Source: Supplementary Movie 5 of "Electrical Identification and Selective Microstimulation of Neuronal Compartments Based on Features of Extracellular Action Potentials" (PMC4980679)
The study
The authors grow rat embryonic cortical neurons (14–28 days in culture) on a chip with 11,011 tiny electrodes (17.8 µm centre to centre). They record electrical signals outside the cells and apply voltage pulses through chosen electrodes to test how different parts of a neuron respond.

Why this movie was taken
It accompanies the single-neuron stimulation test. One electrode gave 60 biphasic pulses (200 µs per phase, ±50 mV, 4 Hz), and recordings from array-wide scans were aligned to the pulse and averaged. Colour-coded electrode signals are overlaid on a still micrograph of sparsely labelled (lipofected, red fluorescent protein) neurons, which look dark here; unlabelled cells may also be present. Colours show the electrical signal, not fluorescence; no colour key is visible in the frames seen. Electrodes near the stimulated one can carry a stimulation artefact. No clock or scale bar is visible in these frames; the frame interval is not stated for this movie.

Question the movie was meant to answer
After the pulse, where and when do electrical signals appear across the array, and how do they relate to the labelled cells?

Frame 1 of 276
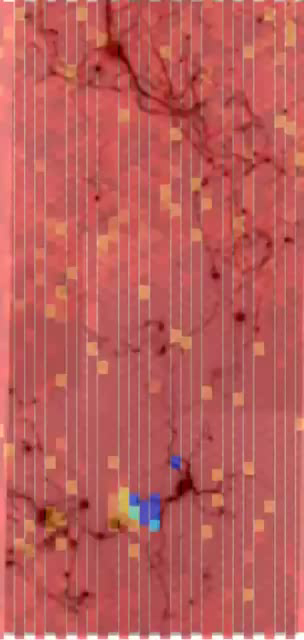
Cortical neurons from embryonic rat have matured on the electrode array into a network of somata, branching dendrites and thin axons, of which only a few cells are labelled. One labelled neuron here extends several neurites from its soma; another, farther off, carries a thick, branching arbor, and unlabelled axons and dendrites may run between them. In such neurons, a brief voltage pulse depolarises nearby membrane, and if enough sodium channels open, an action potential propagates along the axon. Other work places the lowest threshold at the axon initial segment [PMC6424875]. Inward sodium current there gives a sharp negative extracellular signal, which nearby electrodes detect. The experiment asks whether pulses at one site fire this cell, and where the spike then travels.

At this moment the pulse still displaces almost the whole array to one polarity, most strongly around the labelled neuron. Only isolated electrodes, probably unresponsive channels, stay at baseline. One electrode, over the thin neurite about 40 µm from the soma's centre, has the reverse polarity and is probably the driven one, as it resembles the stimulated electrode in a companion recording. A patch beside another proximal neurite, roughly 90 µm away, is also strongly negative. Artefact should surround the driven site evenly, so this one-sided patch suggests early sodium current in membrane there, though one frame cannot prove it. No propagating spike can be identified yet.

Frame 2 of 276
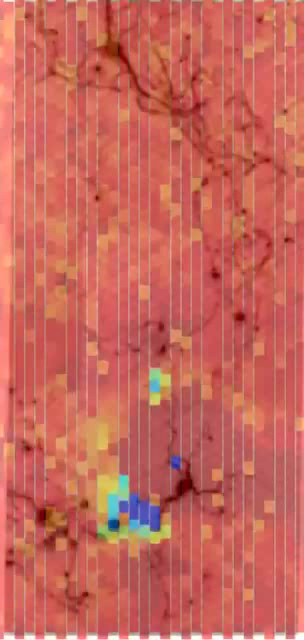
The stimulus artefact is already subsiding across the array, while the labelled neuron's surroundings remain masked. The displacement present from the start weakens everywhere at once, including under the distant arbor, with no wavefront leading out from the neuron. Current spreading through the saline and amplifiers settling do this together, whereas axons in similar cultures conduct spikes at about 0.6–0.7 m/s on average [PMC5633342].

The strong negative patch by the proximal neurite grows away from the soma and gains a weaker fringe. This one-sided growth fits excitation spreading along a neurite or axon better than an artefact centred on the driven electrode. A separate group of electrodes responds near the far course of the thin neurite on which the driven electrode sits. No signal links that group to the soma, so it could be artefact recovery or early firing in this or an unlabelled axon.

Electrodes around the soma stay flat at the positive limit of the display, probably because their amplifiers are saturated. This silent zone does not show that the neuron failed to fire.

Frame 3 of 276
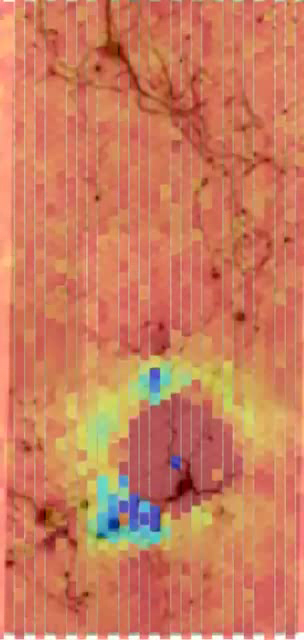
The pulse still masks much of the neuron's own response. A broad ring of negative signal now surrounds a flat, silent zone containing the soma and its proximal neurites, and the ring crosses neurites and open substrate alike, as recovery from spreading current would and a spike confined to an axon would not. The silent zone, wider and less defined a frame ago, is probably amplifiers held at their limit, with the outer ones now recovering. It is centred close to the lone, steady electrode on the thin neurite, as expected if that electrode is the driven one.

The ring is uneven. Signal has strengthened in the patch beyond the opposite proximal neurite and near the far course of the thin neurite, so local sodium current in axons is probably adding to the artefact there. Elsewhere the early displacement keeps relaxing toward baseline across the array at once, under the distant arbor too, so no propagating spike is resolved.

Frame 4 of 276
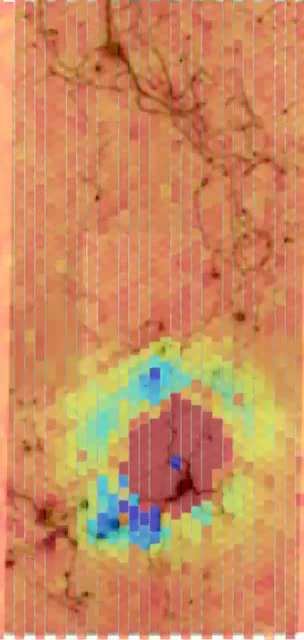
The labelled neuron's response is still hidden, as recovery from the pulse appears to dominate. The silent zone around the soma shrinks at its edges, mainly past the proximal neurite on the side away from the strong patch. Newly freed electrodes there start with weak deviation, while those freed earlier are stronger, as expected if each amplifier leaves its limit and then swings through a slow recovery. The ring deepens and widens on nearly all sides, with or without a labelled neurite beneath, and the array drifts together, including under the distant arbor.

The group over the far course of the thin neurite grows most clearly, spreading to both sides of it rather than along it. Axonal sodium current there, from this cell or unlabelled ones, remains possible, but a spike confined to one thin axon should leave a narrower, travelling track. In the strong patch, some electrodes strengthen while others weaken, so no direction of propagation emerges.

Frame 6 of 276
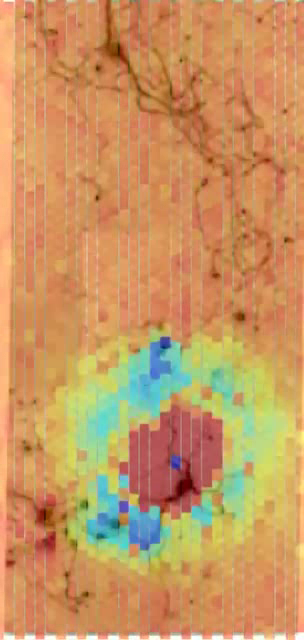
An axonal spike has probably begun to emerge from the artefact. Beyond the tip of the silent zone, the group over the far course of the thin neurite lengthens away from the soma, and its strongest deviation shifts outward by about three electrodes, roughly 50–60 µm. A travelling sodium-current sink would do this, whereas amplifier recovery should follow distance from the driven electrode on all sides. This weakens my previous reading that the group was spreading sideways rather than along the neurite. The source could still be an unlabelled axon alongside, and the trailing electrodes remain deviated, so artefact probably overlaps the spike.

Elsewhere, recovery continues: the silent zone loses electrodes at several edges, and the ring strengthens past the soma's short neurite. The strongest part of the patch by the opposite proximal neurite weakens, as either fading artefact or a passing local spike would. The soma is still masked, so where the spike began cannot be seen, and the distant arbor shows no comparable response.

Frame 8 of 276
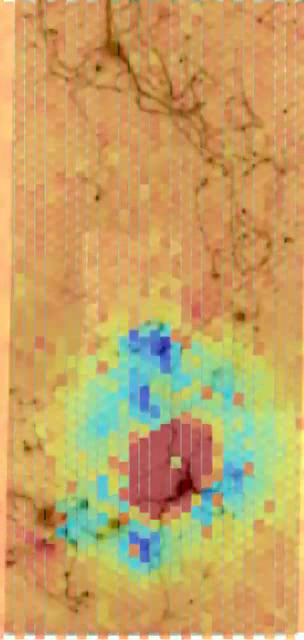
Excitation now appears to be spreading through several neurites or axons, in more than one direction. The patch beyond the proximal neurite has split. One arm advances about three electrodes (roughly 50 µm) toward the neighbouring labelled processes. Beside the proximal neurite, several electrodes that were strongly negative at the start swing off scale to the opposite polarity. Electrodes recovering around the rest of the silent zone change in the reverse order, from positive limit to negative, so amplifier recovery does not explain this; sodium entry followed by repolarising and return currents does. The patch's other arm deepens and shifts away from the soma. A passing spike therefore explains the patch better than the fading artefact I had allowed. At the 50 µs per distinct frame shown by the clocks of the study's companion recordings, the first arm would move at about 0.5 m/s, plausible for these axons.

Signal also strengthens beside the soma's short neurite. Over the far thin neurite, activity holds near its outer end and broadens, while a separate focus appears closer to the soma, so simple outward travel there is less secure. Branches of one axon or several directly excited unlabelled axons could produce this. The soma remains masked, and the distant arbor shows no distinct response. The lone electrode abruptly changes level while its neighbours stay flat, which fits the driven site.

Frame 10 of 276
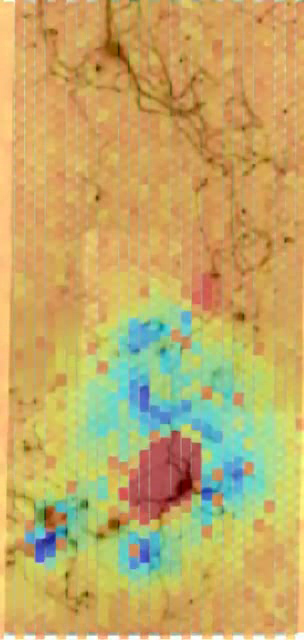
Spikes are now propagating away from the stimulated region along at least two paths, probably axons. Near the neighbouring labelled processes, electrodes just ahead of the front first deviate opposite to the main signal, then swing strongly the other way as it arrives, about three electrodes (50–60 µm) farther out. That order is expected of an axonal spike: local-circuit current leaves the membrane ahead of the front, then sodium current rushes in. Spreading artefact would not explain it.

A second front leaves the far thin neurite: the original focus weakens while a similar leading zone moves toward the distant arbor's nearest thin process, with new signal just behind it. This restores outward travel there, but does not show contact with the arbor; either path could be an unlabelled axon.

The lower arm of the split patch stays put, so my reading of it as a travelling spike is weakened. A new band follows the retreating edge of the silent zone and could be amplifier recovery; the soma remains masked.

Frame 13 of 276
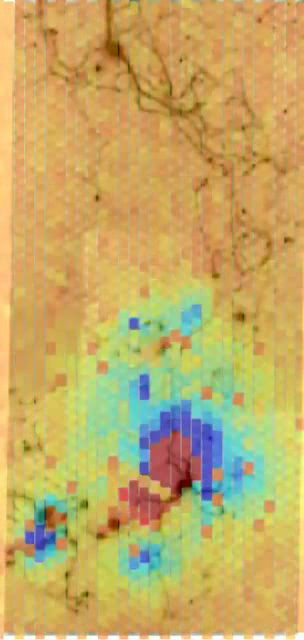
The two spikes keep moving outward, while electrodes around the labelled soma swing strongly. Near the distant arbor's closest thin process, the opposite-polarity zone ahead of the front fades and part of it turns weakly toward the main signal, as expected when axonal sodium current follows the local-circuit current. The focus behind it shrinks to almost nothing, so that stretch of membrane is probably repolarising. Among the neighbouring labelled processes, the strong sink shifts slightly and breaks up.

A deep crescent now follows two sides of the soma's silent zone and includes electrodes freed earlier, which deepen together. It crosses open substrate, so amplifier recovery is likely, but sodium current in the soma's initial segment or proximal neurites could add to it. On the opposite side, beside the proximal neurite where the first patch lay, a block of electrodes separates from the silent zone and stays strongly opposite in polarity. Several of its sites were the strongest sinks at the start, so this is probably membrane repolarising behind the lower spike rather than saturation alone. The soma itself remains masked.

The unchanged first frame of this interval is an exact repeat, as every sixth frame is, and does not mean that the spikes paused.

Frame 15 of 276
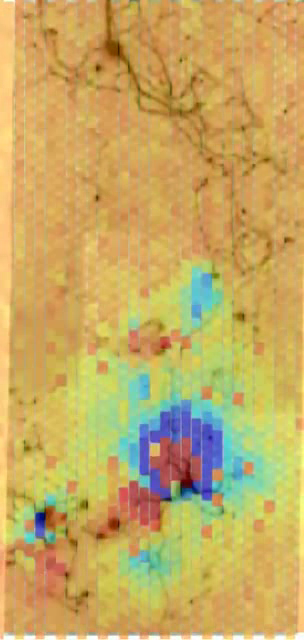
The upper spike has moved farther along its axon and the membrane behind it is probably repolarising. The sink shifts about two to three electrodes to the distant arbor's nearest thin process, while the stretch it left swings to the opposite polarity. An advancing sink followed by outward current, probably potassium plus local-circuit return current, strengthens the case for a spike. The arbor itself stays quiet, so nothing yet shows that this axon contacts it.

Among the neighbouring labelled processes, the other sink narrows, and a new opposite-polarity patch grows along its far side. That patch lies mostly beyond the sites the sink has occupied, so local-circuit current leaving membrane ahead of the front is likelier than repolarisation. The block beside the stimulated neuron's proximal neurite keeps its opposite polarity, as repolarising membrane would. The split patch's lower arm fades.

Around the soma, electrodes on the side facing that block deepen strongly soon after release, closing most of the ring. Electrodes at the soma's edge now respond, but artefact still prevents identifying somatic firing.

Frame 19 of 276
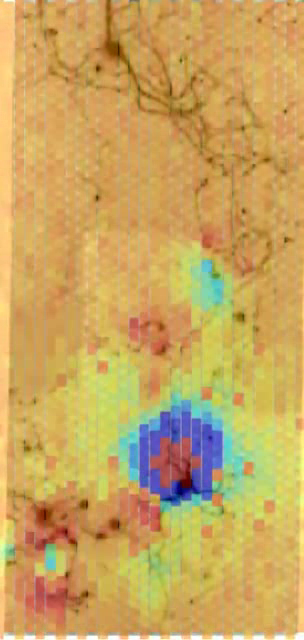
The lower spike has continued among the neighbouring labelled processes, into the zone where local-circuit current had been leaving the membrane. The old sink weakens, then a new one appears two to three electrodes (about 50 µm) farther out, inside the opposite-polarity patch, while the opposite signal persists beyond it. The stretch left behind then swings the other way, as repolarising membrane would. Nearer the stimulated soma, the opposite-polarity block beside the proximal neurite begins to subside, so that membrane is probably returning to rest. Weak deviation at the array's edge could be a second branch.

The upper spike advances only slightly and its sink shrinks, while an opposite-polarity spot strengthens ahead, along the distant arbor's thin process. That fits a spike still approaching, but the arbor's soma and thick branches stay quiet. The focus between this path and the stimulated soma fades and turns weakly opposite.

At the soma's outer edge, electrodes deepen strongly, yet recovery there could hide or mimic somatic firing.

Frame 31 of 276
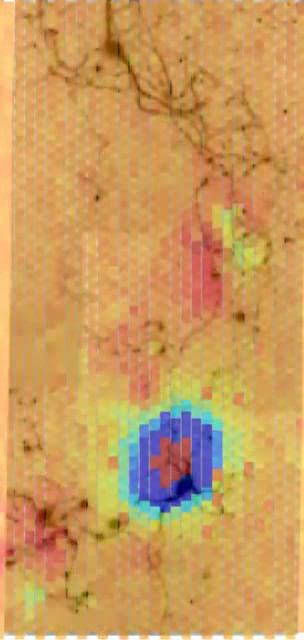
Both axonal spikes have divided, and their sinks weaken as they spread into branches. The upper sink advances about three to four electrodes (roughly 70 µm) and strengthens. It then separates: one part follows the distant arbor's thin looping process, another begins to climb beside it toward the arbor, and a weaker focus travels about 100 µm across apparently unlabelled substrate before fading. This suggests branching, with at least one branch probably unlabelled. The lower sink likewise advances, then splits in two. Both paths leave long opposite-polarity trails, as expected from repolarising potassium and return currents. The weaker sinks could mean thinner branches, whose smaller membrane area carries less current, or, on the lower path, axons passing off the array. The arbor's soma and thick branches stay quiet, so no synaptic response is evident.

Around the stimulated soma, the strong signal becomes a nearly even ring, while weaker deviation farther out subsides. An electrode over the soma leaves its limit late and swings like those freed before it. I now favour amplifier recovery over initial-segment current for the deep crescent, though a somatic spike could be hidden beneath it.

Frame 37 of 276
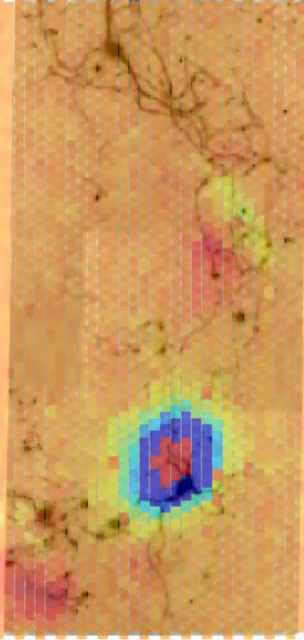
The upper axonal spike is still propagating. Its branch beside the distant arbor's looping process strengthens to a compact sink, then weakens while that sink's edge creeps toward the arbor. A faint opposite-polarity spot remains at the arbor's nearest branches, so local-circuit current may be leaving membrane ahead of the front. The other branch stays weak and lengthens alongside. The trail behind them shrinks, as expected when potassium and return currents subside. The arbor's soma and thick branches remain quiet.

The lower spike has completed its visible passage. Its last sink vanishes and the same site swings strongly opposite, so this membrane is probably repolarising, while the stretch behind it, among the neighbouring labelled processes, returns toward baseline. With no new sink beyond, the axon probably ends nearby or passes off the array.

Around the stimulated soma, the ring contracts slowly on its outer side. The remaining silent electrodes hold the positive limit for most of the interval, then begin to relax together. This even behaviour favours amplifier recovery over somatic firing.

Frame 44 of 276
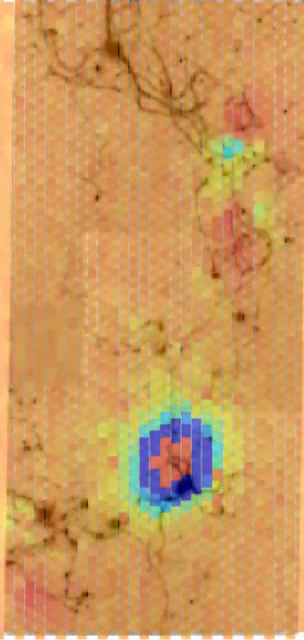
The upper spike has reached the outer thin branches of the distant arbor, and its active membrane has regained strength. Its weak sink fades, then a new one appears about two electrodes (roughly 40 µm) farther on, deepens over several frames and edges toward the thicker branches. An opposite-polarity spot moves ahead of it, where local-circuit current probably leaves membrane not yet excited. Behind, similar signal shifts onto the looping process, consistent with repolarisation following the front. The side branch narrows to a compact spot that moves about 40 µm outward without losing strength, so it too carries a spike.

This could be an unlabelled axon crossing the arbor, but my notes overlooked another possibility: the pulse may have excited the arbor neuron's own axon, sending a spike backward toward its soma. That soma and its thick branches remain quiet, so neither this nor synaptic contact is shown.

Along the lower path, the last opposite-polarity patch relaxes almost to baseline without a new sink. The ring around the stimulated soma keeps shrinking gradually, and the silent electrodes inside it relax together toward baseline, as slow amplifier recovery would produce.

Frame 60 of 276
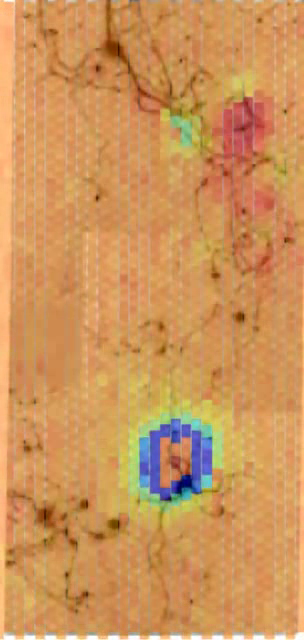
The upper spike regains about the strength it had before it first branched, then probably divides again at an axonal branch point. It climbs to the arched outermost branch of the distant arbor, turning the former opposite-polarity site into a deep sink. That supports local-circuit current leaving membrane there ahead of the front. The sink then splits: one part fades just beyond the arch, while the other swings about 100 µm onto the arbor's thicker branches. More active membrane where branches meet could explain the brief strengthening, as could closer contact with the electrodes. Strong opposite polarity fills the vacated stretch, consistent with repolarisation.

A faint opposite-polarity trace now lies farther along a branch toward the arbor's soma. This makes backward conduction in that neuron's own axon more plausible, but a crossing unlabelled axon remains possible and the soma is quiet. The weaker side branch broadens and moves outward before fading.

Around the stimulated soma, the remaining silent electrodes settle together to baseline, supporting amplifier recovery.

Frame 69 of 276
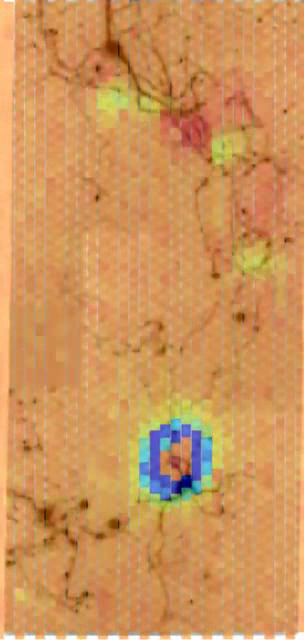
The upper spike is closing on the distant arbor's soma. Its strong sink on the thick branches fades and shifts along them. Weak sink signal then emerges nearer the soma and grows, about 100–120 µm farther on, where opposite polarity had briefly appeared. Faint opposite signal now lies close to the soma, consistent with local-circuit current leaving membrane ahead of the front. Backward conduction in that neuron's own axon becomes more plausible, but the leading sink lies partly beside the labelled branches, so a crossing unlabelled axon still fits. The soma shows no strong response.

Repolarising membrane probably produces the opposite-polarity patch sliding onto the thick branches behind. A weak sink spreads behind that patch, and another rises near the looping process's lower end, with opposite signal briefly beyond it. Later spikes in other branches or axons could cause both, as could slow after-currents.

Around the stimulated soma, a few silent electrodes escape and swing strongly while the outer ring fades, again fitting amplifier recovery.

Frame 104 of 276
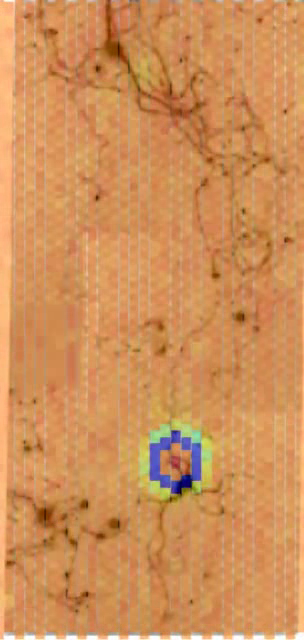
The upper spike reaches the distant arbor's soma, probably divides beside it and leaves along the thick process beyond, probably running off the array. One part of its sink weakens beside the soma and fades among thin processes on the far side. A second, faint focus appears on the thick branch leading to the soma, briefly covers the soma's edge, then emerges on the process beyond and moves to the array's edge, with opposite-polarity, probably repolarising, membrane behind. The signal is weaker at the soma than on the process after it. If the spike had run backward into this neuron's initial segment and soma, I would expect a larger signal there, so this weakens my antidromic reading. A fine unlabelled axon following the arbor fits better, though weak somatic invasion remains possible.

The two later sinks are probably spikes too, not slow after-currents: each moves with opposite polarity trailing. One follows the first spike's route up the thick branches and fades near the soma, as a slower branch or second axon would. The other crosses from below the looping process to the array's side edge.

Around the stimulated soma, the ring keeps fading from outside while the last released electrodes swing strongly. With axonal signals nearly gone, this persistence again fits amplifier recovery.

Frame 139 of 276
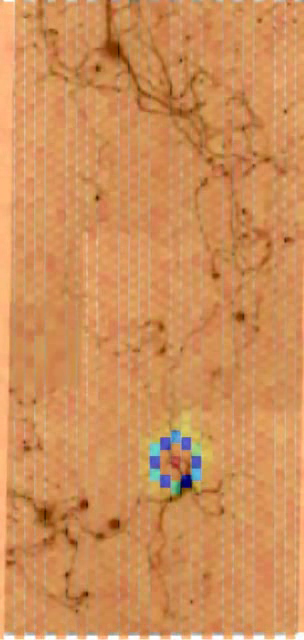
The axons have finished their visible response, and the array outside the stimulated region returns to baseline noise. The faint sink and opposite-polarity traces along the distant arbor disappear early and nothing follows, so no labelled neuron shows a consistent delayed spike. That does not exclude synaptic transmission: subthreshold potentials are small outside the cell, and averaging blurs spikes with variable timing.

Around the stimulated neuron, the decay follows electrode geometry rather than cell shape. The six electrodes two spacings from the driven site (about 36 µm) weaken one after another, including the one at the soma's edge, while the six slightly nearer (about 31 µm) stay strongly deviated and the adjacent six remain flat. This is stronger evidence for amplifier recovery. The deepest remaining signal lies beside the soma and its neurite; close membrane contact might modify it, but it outlasts the axonal spikes' whole passage, so it is too prolonged to be an ordinary somatic spike. Whether the soma fired earlier remains hidden.

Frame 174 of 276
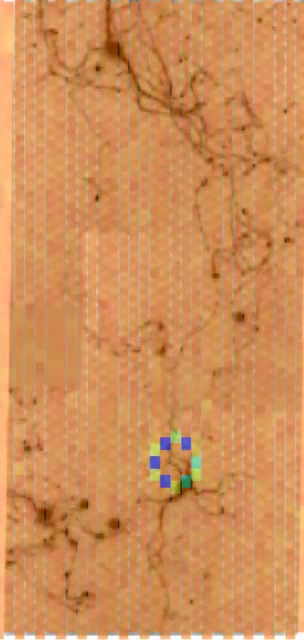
The neurons show no further spike, and the array away from the stimulated region stays at baseline noise. Averaging would still hide weak synaptic potentials or variably timed firing, so the neurons need not be electrically silent.

Around the labelled soma, the remaining signal decays smoothly in place. The driven electrode, beside the neurite, loses its opposite-polarity deviation early, probably as its amplifier or electrode surface relaxes from the pulse. The electrodes at about 36 µm weaken steadily, including the one at the soma's edge. Of the six at about 31 µm, the deepest, beside the soma and neurite, begins to recover, followed by one farther along that side. The other four look unchanged, but they lie at the end of the display range (−35 µV in the study's companion recordings), so they may be decaying unseen.

Geometry alone therefore explains less than my last note claimed: channel differences, or perhaps cell contact, also affect recovery. The soma-side signal relaxes without a second swing or spread along the neurite, so it gives no evidence of late somatic firing.

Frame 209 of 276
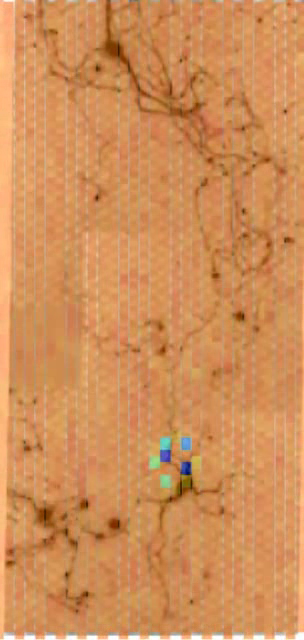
The neurons still produce no detectable spike, while the innermost electrodes around the driven site begin their own delayed recovery. The four electrodes at about 31 µm that had stayed beyond the display range now come back into it and decay one after another in place, and the deep signal beside the soma falls almost to baseline. Two of the six adjacent electrodes, flat until now, then escape. The one on the far side from the soma swings out of the display range and remains there; later the one over the neurite nearest the soma deviates weakly, then swings deeply.

That sequence repeats what the outer rings did, so the inner silence was most likely amplifier saturation, not inactive membrane. Distance sets the broad order of recovery, and channel differences probably stagger it within each ring. The late swing on the neurite could be mistaken for a somatic or axonal spike, but its counterpart across the driven site and its lack of spread argue against that. In the study's companion recordings, the same small core persists around driven electrodes at similarly late times. The distant arbor stays at noise level.

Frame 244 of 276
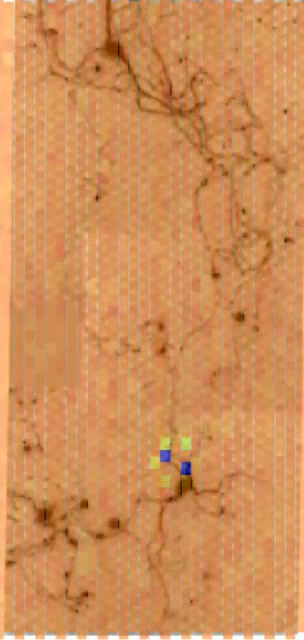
The neurons remain without a detectable spike, and what is left around the driven site is almost certainly the recording system settling after the pulse. The four electrodes at about 31 µm keep decaying in place, the strongest dropping quickly at first and then slowing as it nears its neighbours' level. The weak signal at the soma's edge fades nearly to baseline. Smooth relaxation like this suits an amplifier or electrode surface discharging, whereas sodium and potassium currents would reverse and move along the neurite.

The two adjacent electrodes that escaped, including the one over the neurite nearest the soma, stay beyond the display range throughout, so any change in their true level is hidden. Staying there this long, without reversal or spread, rules out an ordinary spike, which would have been brief. The other four adjacent electrodes stay flat and are probably still saturated, so any early firing at this neurite remains hidden. The distant arbor stays at noise level, with no consistent delayed response.

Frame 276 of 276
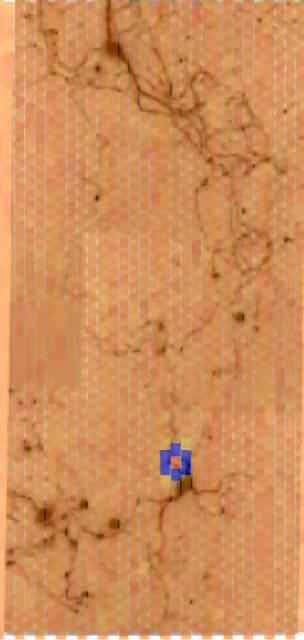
The labelled neurons show no further spike, and the last electrodes around the driven site leave saturation. The four adjacent electrodes that had stayed flat escape one after another, first one on the side toward the distant arbor, then the others. All six now hold the same strong level, whether over the neurite or bare substrate. This symmetry confirms that the late swing on the neurite was amplifier recovery, since a membrane spike would not fill an even ring and stay there. The electrodes at about 31 µm fade further in place.

The driven electrode regains an opposite-polarity deviation as its neighbours escape, then partly weakens. It had therefore not settled for good, as I implied earlier; its amplifier or electrode surface is probably still discharging.

The distant arbor stays at noise level. The movie's clearest neuronal response remains the early spikes travelling outward along axons, possibly unlabelled. Whether the stimulated soma or its initial segment fired stays hidden, and no synaptic response is shown.

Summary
Cultured cortical neurons carry signals as axonal action potentials: sodium current enters at the front, local-circuit current leaves the membrane just ahead, and potassium and return currents follow behind. The pulse is delivered over a thin neurite about 40 µm from the labelled soma. In frames 1–4 an array-wide artefact subsides and saturation masks the membrane near the driven electrode, but one patch beside another proximal neurite is already strongly negative. By frame 8 several of its electrodes reverse polarity, as repolarising membrane would, while a lower spike runs outward. It crosses the neighbouring labelled processes, divides near frames 26–31 and ends visibly by frame 37. The upper spike emerges along the thin neurite by frames 6–10, branches near frames 25–31 beside the distant arbor, regains strength and divides again by frame 60. It then passes the arbor's soma and reaches the array edge near frames 86–92. Two later sinks move during frames 63–104. After frame 110 no further spike is detected. The remaining signal, contracting in rings until frame 276, is almost certainly recovery of the recording system; similar rings surround driven electrodes in the companion recordings.

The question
The movie answers this largely. Signals appear first around the driven site, mixed with artefact (frames 1–4), then travel outward along at least two branching routes (frames 6–37), and the upper route continues to the far array edge (frames 44–92). The order of sink and opposite polarity supports propagating axonal spikes, and their survival of averaging suggests timing locked to the pulse. Parts of both routes follow labelled processes, but other parts lie beside them or over apparently unlabelled substrate. The spikes may run in the labelled neuron's own fine axon, in unlabelled axons, or both. Saturation hides whether its soma or initial segment fired, and no synaptic response is shown. Every sixth frame is a repeat. If each distinct frame is 50 µs, as the clocks of the study's companion movies show, the lower spike starts at about 0.4 m/s and the upper one averages about 0.2 m/s. These are slower than the mean of 0.6–0.7 m/s in similar cultures [PMC5633342], as thin branches could be.

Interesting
First, the upper spike weakens after branching, then regains its earlier strength at the arbor's arched outer branch, where it appears to divide (frames 44–60). Extra membrane, denser sodium channels or closer electrode contact could explain this. The recovery is clear; its cause is uncertain. Sodium-channel staining and axon reconstruction could separate these.

Second, a spike follows the distant arbor past its soma with only a small signal there (frames 60–92). A fine axon running along dendrites, perhaps making synapses, seems likelier than backward invasion, with moderate confidence. Patch-clamping that soma during stimulation would distinguish a backward spike, a synaptic potential and no response; axonal and synaptic staining would show contacts.

Third, later sinks appear, one retracing the upper route (frames 63–104). A slower branch, a second axon or a repeated spike could produce them. That they travel is fairly secure; their origin is not. Single-trial recordings, synaptic blockers and threshold steps could tell whether they share one source.

